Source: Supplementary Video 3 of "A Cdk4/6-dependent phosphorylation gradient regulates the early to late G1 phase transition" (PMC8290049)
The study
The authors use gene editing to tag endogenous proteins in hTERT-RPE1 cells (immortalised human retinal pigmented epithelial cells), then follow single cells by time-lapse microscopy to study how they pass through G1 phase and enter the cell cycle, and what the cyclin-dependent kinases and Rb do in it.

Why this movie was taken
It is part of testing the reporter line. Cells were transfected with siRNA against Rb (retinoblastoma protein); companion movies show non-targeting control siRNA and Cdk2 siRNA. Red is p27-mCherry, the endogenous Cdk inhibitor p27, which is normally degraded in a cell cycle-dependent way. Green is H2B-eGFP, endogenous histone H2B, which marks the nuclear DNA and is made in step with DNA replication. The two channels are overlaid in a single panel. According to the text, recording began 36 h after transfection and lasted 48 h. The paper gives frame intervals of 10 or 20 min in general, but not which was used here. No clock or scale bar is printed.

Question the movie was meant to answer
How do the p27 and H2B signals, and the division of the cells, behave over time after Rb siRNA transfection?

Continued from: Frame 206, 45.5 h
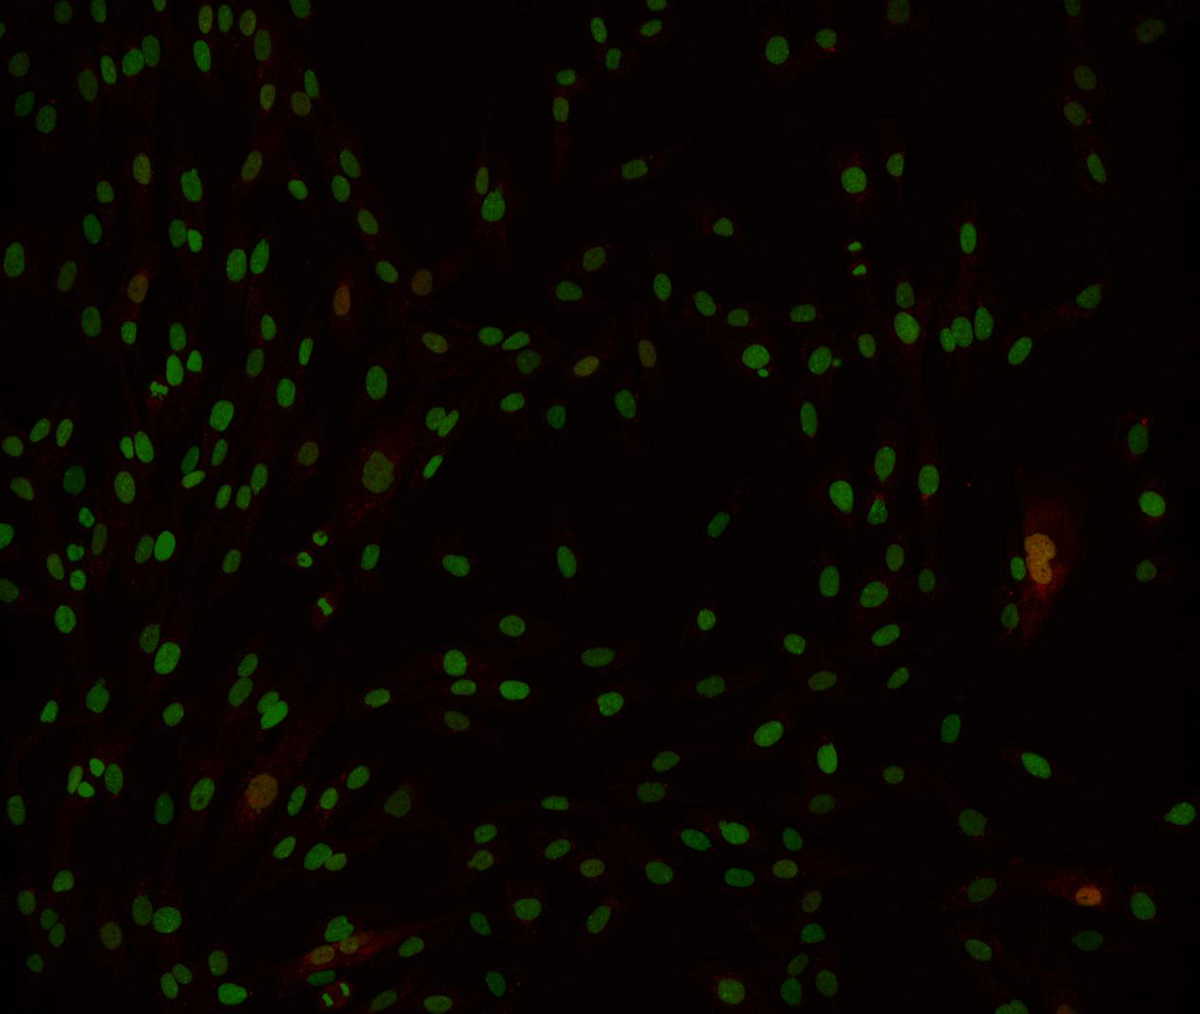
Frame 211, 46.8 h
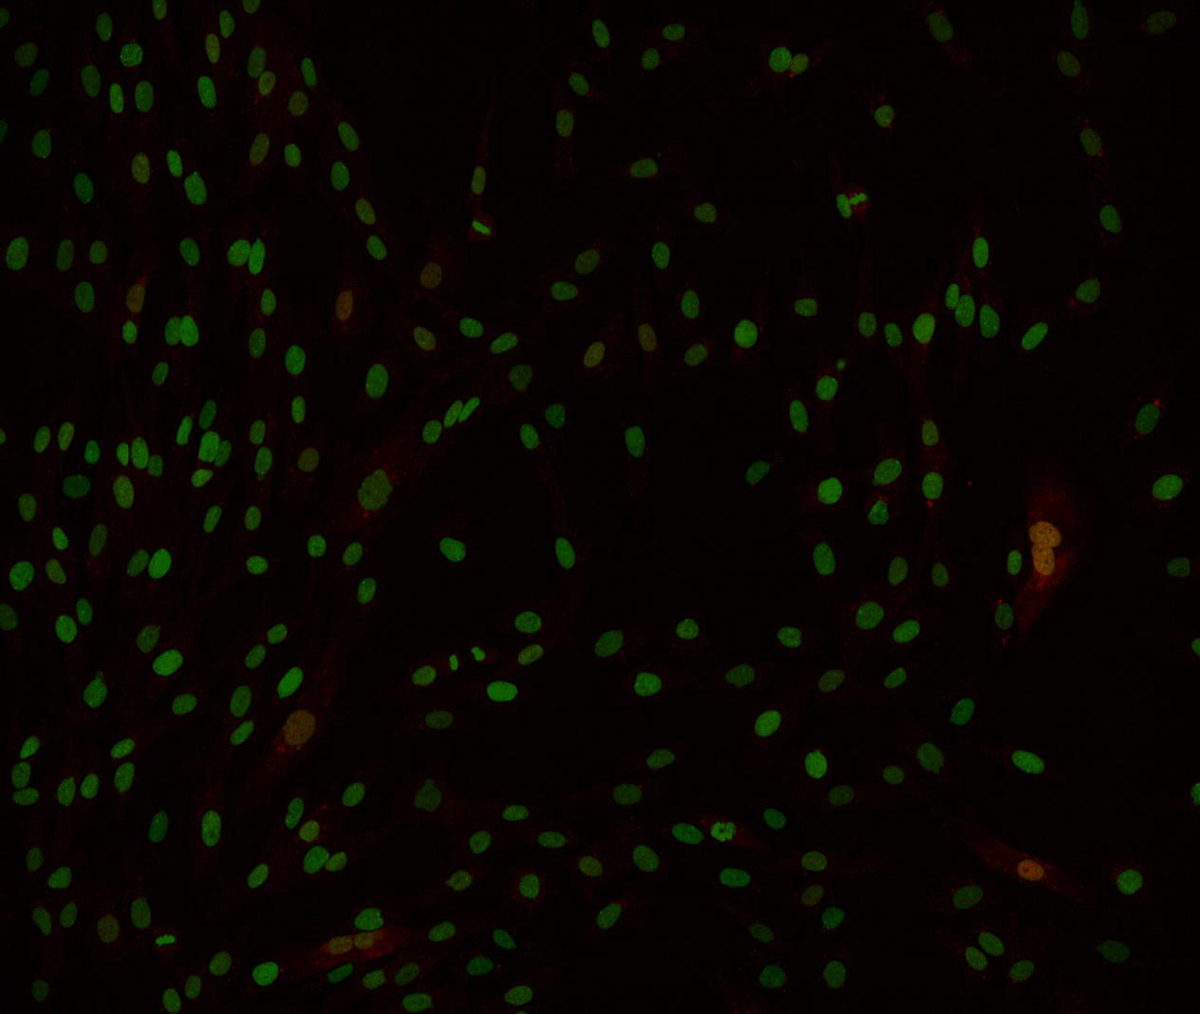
Cells are still leaving G2 and passing quickly through M phase. In the left-hand group, the condensed cell and a nearby metaphase cell from 45.5 h both have separated chromatin by 45.8 h and re-forming nuclei by about 46.0 h. Left of centre, an H2B-bright, p27-poor cell is in interphase at 46.3 h, forms a plate by 46.5 h and has separated chromatin by 46.8 h. Such timing fits abrupt Cdk1 activation and prompt APC/C activation.

Two H2B-bright cells, at upper centre and upper right, still have interphase nuclei at 46.5 h but hold condensed plates at 46.8 h. Their p27-channel halos again favour concentrated cytoplasm or autofluorescence over renewed nuclear p27. A lower-left plate and a coarsely condensed lower-centre nucleus show that mitotic entry continues elsewhere.

The upper probable tetraploid daughter is now p27-poor, at about a third of its peak p27-to-H2B ratio, and its summed H2B is about 1.6 times its earlier plateau, so it is probably late in replication. The binucleate cell and the lower-left pair remain undivided, even though the dividing cell beside that pair completes anaphase. The migrating p27-positive cells at lower left and lower right also keep their signal. Loss and retention of p27 thus coexist after Rb siRNA, but per-cell knockdown is unknown.

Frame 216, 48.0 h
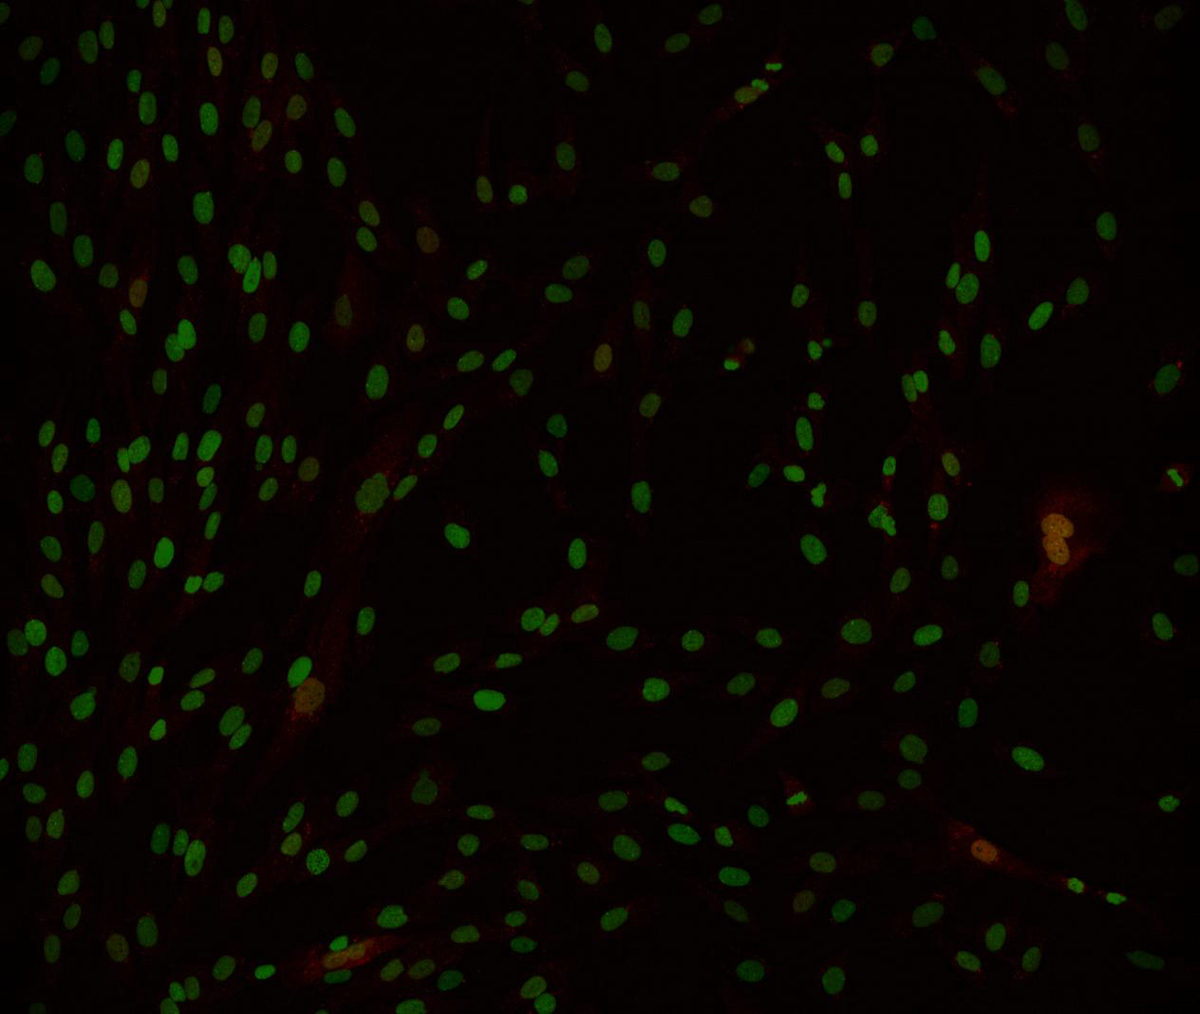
Cells are still leaving G2 as recording ends, about 84 h after transfection. In the left-hand group, an H2B-bright, p27-poor cell has an interphase nucleus at 47.0 h, ragged condensed chromatin at 47.3 h, a plate at 47.5 h and separated chromatin by 47.8 h. Near the lower-right p27-positive cell, an H2B-bright neighbour divides by 47.8 h while that cell migrates without dividing. Several cells right of centre also divide; a tiny body persists beside one probable daughter, favouring a micronucleus. A nearby cell, still rounded in late prophase at 47.5 h, has a plate at 47.8 h and two separated masses at 48.0 h. One mass is fainter and blurred, probably a sister lying out of focus in an ordinary anaphase. New plates at the right edge and lower centre show that mitotic entry continues.

Both binucleate-looking p27-positive cells remain undivided. Of the two probable tetraploid sisters, the upper is now p27-poor and larger while the lower keeps its p27. Overall, Rb siRNA is compatible with sustained proliferation by p27-poor cells, without eliminating p27 everywhere. Whether Rb loss speeds cycling, or p27-high cells escaped knockdown, needs an Rb measurement and matched single-cell traces from the control.

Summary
HTERT-RPE1 cells normally hold p27 in G1, degrade it around S-phase entry as Cdk2 becomes active, and make histone H2B alongside DNA. In HeLa cells, mutual antagonism between Cdk2 and p27 makes that entry switch-like [PMC4802413]. After Rb siRNA, the cells kept to this pattern while dividing out of step. About 45 nuclei at 0 h became about 130 by 27.0 h and about 260 by 48.0 h, through division plus some migration. Three tracked p27-positive nuclei lost most of their p27 between 18.6 and 24.7 h while summed H2B rose 1.5- to 2.2-fold. Nearly all cells entering mitosis were p27-poor, and many went from intact nucleus to separated chromatin in 30 to 60 minutes. Mitoses were visible from 2.7 h, frequent from about 25 h, and continued to the end. A few large, p27-high cells stood apart. One binucleate cell accumulated p27 until about 22 h, lost it as its H2B doubled by 27 h, and divided near 31 h. Another accumulated p27 steadily from 27 h and was still undivided at 48.0 h. So degradation and re-accumulation both persisted. No clock is printed, so durations depend on the assumed frame interval.

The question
After Rb siRNA, most cells showed low nuclear p27 with moderate to strong H2B and divided throughout. The share of nuclei with a high p27-to-H2B ratio fell from about 24% at 0 h to 8% at 48.0 h, but p27 was not abolished: it rose in a few non-dividing cells (36.1, 42.1, 48.0 h). H2B was shared at mitosis, but its baseline varied between cells. In the companion control movie the cells also divide throughout, from about 44 to over 400 nuclei, while p27-bright nuclei become more common. At about 200 nuclei in each field, about 13% are p27-bright in the control and 5% after Rb siRNA. After Cdk2 siRNA about nine in ten nuclei become p27-bright, and growth stops. Continued division is therefore shared with the control, and lower p27 is the difference. It fits Rb helping to keep p27 stable, but these are single fields with no Rb measurement, cell arrangement differs, and equal display scaling is not assured. The movies do not show that Rb loss sped the cycle.

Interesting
A binucleate cell condensed both nuclei together and divided into two large mononucleate cells (30.4 to 31.9 h), each with about half its summed H2B. The event is clear; tetraploid daughters are probable. Both rebuilt p27 to similar levels by about 38 h; then one lost p27 from about 42 h as its H2B rose 1.6-fold, while the other stayed p27-high to 48.0 h. Sisters from one division can thus have unequal G1 lengths. Rb loss might let such cells bypass arrest. Test by chromosome counting and by inducing binucleate cells with and without Rb siRNA.

The other binucleate cell's p27-to-H2B ratio rose from about 1.0 to 1.7 over 21 h without H2B gain while neighbours divided. It could have escaped knockdown, or be arrested through p53-p21 or p107/p130. The p27 rise is clear, its cause unknown. Stain the same cells for Rb, phospho-Rb and p21 after imaging, then deplete p27.

Tiny compact chromatin bodies were seen near the centre, where a nucleus misshapen since at least 12 h parted in two by 30.7 h, and right of centre (40.8 h onward), perhaps nuclear fragmentation or micronuclei from missegregation. I am moderately sure they are abnormal. Image lamin, centromeres and caspase activity at higher magnification, against control siRNA.

